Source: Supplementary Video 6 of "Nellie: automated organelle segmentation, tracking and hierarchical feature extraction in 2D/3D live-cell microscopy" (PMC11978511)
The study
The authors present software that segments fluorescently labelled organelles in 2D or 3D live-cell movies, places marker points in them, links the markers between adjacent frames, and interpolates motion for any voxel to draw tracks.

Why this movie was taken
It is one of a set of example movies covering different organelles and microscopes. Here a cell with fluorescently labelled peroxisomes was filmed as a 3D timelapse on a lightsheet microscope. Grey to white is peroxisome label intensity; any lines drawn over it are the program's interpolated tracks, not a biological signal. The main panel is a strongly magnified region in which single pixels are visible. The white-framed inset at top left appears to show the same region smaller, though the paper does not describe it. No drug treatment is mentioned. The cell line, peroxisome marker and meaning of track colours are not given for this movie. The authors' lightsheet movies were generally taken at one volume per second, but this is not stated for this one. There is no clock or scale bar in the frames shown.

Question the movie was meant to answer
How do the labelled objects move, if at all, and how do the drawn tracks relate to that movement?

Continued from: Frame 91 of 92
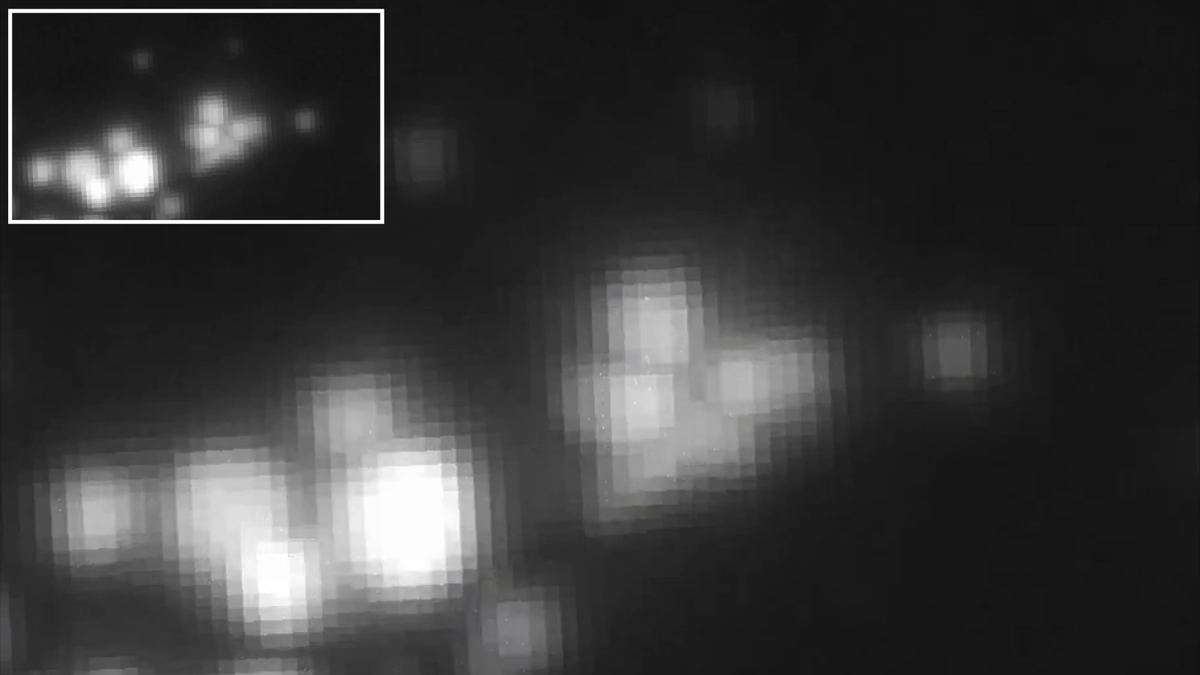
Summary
Peroxisomes are small metabolic compartments. In other mammalian cells, about 90% make slow, short-range movements and about 10% make fast directed runs (PMC7966214). Here they stayed in two crowded groups with a few isolated, dimmer neighbours, and none made a long run, fused or divided.

The movie contains only three distinct volumes, played forward and then backward in a 30-frame cycle about three times, perhaps covering seconds. The opening volume (frames 1–6) gives way to a second (frames 7–12) and a third (frames 13–21). The image then returns to the second (frames 22–27) and the first (frames 28–36). While playback reverses, tracks step back before the image, so the hooks vanish at frame 19 and all lines at frame 25 without any peroxisome moving. In recorded order there are two small steps, which fit local jostling; tethers, cytoskeleton and slower behaviour remain untested.

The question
Partly answered. In the first step, isolated peroxisomes moved by about 7–15% of their apparent width in different directions, so simple whole-cell drift cannot explain everything. In the second, the lone peroxisome beyond the dimmer group turned down and toward that group by about a tenth of its width, while the two faint ones hardly moved. For the lone peroxisome, tracks agree with both steps in direction. The hook is about the size of its second step, but the lines for the first are several times longer than the visible shift. The peroxisome below the brightest body has tracks on a slant that does not match its shift, merged signals leave the dimmer group's sideways tracks uncertain, and the faintest peroxisome shifts without a track. Replayed volumes add no independent support, and motion in depth cannot be judged.

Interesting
First, track length does not rank mobility. The lone peroxisome has the longest lines, yet the two faint ones moved more in the first step with short or no tracks. Weak signals may be located less precisely, or the lines may include motion in depth. Confidence is moderate for the mismatch and low for its cause. Imaging fixed cells the same way would measure the tracking error; labelling ER and depleting the ACBD5–VAPB tether, whose ACBD5 partner's loss increases peroxisome movement in fibroblasts (PMC5294785), would test confinement.

Second, the brightest body's intense core is broader in the opening volume than in the second, but allowing for the overall dimming leaves its size nearly the same. Its outer edge away from its group brightens relative to the rest while the peroxisome above it dims. A slight sideways shift or movement in depth could explain this. Confidence is low, because the core is saturated. Super-resolution imaging with membrane and matrix markers would show whether it is one peroxisome or several.

Third, the dimmer group's side peroxisome has a distinct core with a fainter extension in frame 1, looks more evenly elongated in frame 25, and is where new tracks appear at frame 13. This could be two neighbours jostling or an elongated peroxisome preparing to divide. Confidence is very low. Labelling PEX11β and DRP1 over many minutes could reveal constriction and division.

